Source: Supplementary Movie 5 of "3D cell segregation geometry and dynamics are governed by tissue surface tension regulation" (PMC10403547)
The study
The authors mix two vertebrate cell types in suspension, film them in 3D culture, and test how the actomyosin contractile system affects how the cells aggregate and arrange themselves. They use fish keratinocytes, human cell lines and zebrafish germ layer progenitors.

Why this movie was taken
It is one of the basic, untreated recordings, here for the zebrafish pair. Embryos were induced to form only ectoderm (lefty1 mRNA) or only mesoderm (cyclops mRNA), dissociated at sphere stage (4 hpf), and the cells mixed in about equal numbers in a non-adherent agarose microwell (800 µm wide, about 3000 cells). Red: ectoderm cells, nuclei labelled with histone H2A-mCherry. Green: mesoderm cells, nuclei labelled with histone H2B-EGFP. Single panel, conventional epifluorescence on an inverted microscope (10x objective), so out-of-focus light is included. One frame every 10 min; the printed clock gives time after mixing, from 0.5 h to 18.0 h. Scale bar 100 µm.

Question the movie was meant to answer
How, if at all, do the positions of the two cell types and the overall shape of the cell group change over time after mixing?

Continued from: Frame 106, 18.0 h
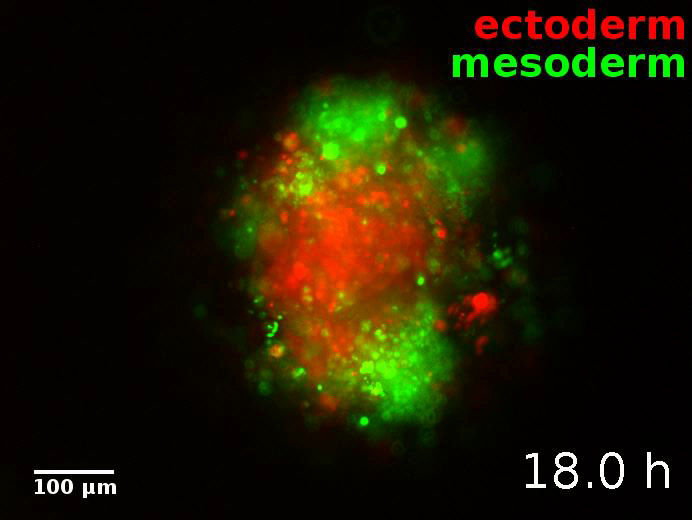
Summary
Ectoderm and mesoderm progenitors, able to hold only one another, assemble a tissue and partly unmix. Cadherin adhesion and cortical actomyosin probably drive this, but only nuclei are labelled here. At 0.5 h the cells form a loose, patchily mixed field about 550 µm across. Compaction starts first, unevenly, while like cells gather locally; by 4.5 h ectoderm has a compact clump and mesoderm a broad band. The outline contracts fastest from about 4.5 to 6.5 h, drawing in along its long axis, and by 9 h it is nearly circular, less than half its early area, with ectoderm clumps joining into a broader region. From 9.2 to 12.5 h it turns in bursts almost as one piece, so contacts carry force across it, while shrinkage stops at about 340 µm; from 12.8 to 14 h it turns back by about 45°. Mesoderm then withdraws into caps, one of which splits from 14.7 h, and the mass lengthens to the end. By 18.0 h an ectoderm-rich core lies among separate mesoderm lobes in an elongated mass roughly 450 by 330 µm.

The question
The movie answers partly. The two types clearly change from a mixture (0.5 h) through small like-with-like groups (4.5 h) to a broad ectoderm region bordered by mesoderm (8.8 and 12.5 h), then an ectoderm-rich core with peripheral mesoderm lobes (18.0 h). Most inside–outside order appears late: ectoderm's share of the signal near the centre is about half at 9 h and about 0.7 by 18 h. The group contracts from a ragged field to a compact, nearly round mass by about 9 h, then becomes elongated and lobed after about 13 h, its outline growing again by about a quarter. Earlier work in culture found mesoderm around higher-tension ectoderm (PMC5450835), but full envelopment is not shown here: ectoderm still reaches the margin at 18.0 h. Another untreated aggregate from the same study, reconstructed in 3D, also ends with central ectoderm flanked by mesoderm lobes. Out-of-focus light and turning hide the depth arrangement, and one untreated aggregate cannot show whether actomyosin causes the sorting.

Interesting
1. The rounded aggregate elongates again as mesoderm lobes bulge (13–18 h), from about 350 to 450 µm long with little change in width. Tissue surface tension alone would favour rounding, so mesoderm may be extending actively, as in zebrafish explants given Nodal ligand (cyclops), where extension largely needs planar cell polarity (PMC7250581). Confidence is good for the shape change, low for the cause, since tilting or flattening could contribute. Light-sheet tracking with planar polarity signalling blocked would test it.

2. The aggregate turns by roughly 165° in bursts, including about 50° within 10 min at 10.3 h after a small recoil, then reverses by about 45° after 12.8 h. The turning is clear; the recoil, jump and reversal favour slipping in the well or tension release over collective migration in one direction, and the companion 3D aggregate shows no obvious turning from 11 to 16 h. Embedding aggregates in soft gel, inhibiting myosin and filming faster would separate these.

3. Large nuclear bodies of both types fragment (mesoderm by about 3 h, ectoderm by 16.7 h), and some remnants end at the margin. This suggests apoptosis and exclusion; moderately sure of death, less of active exclusion. A live caspase reporter and caspase inhibition would test both, and whether death affects sorting.

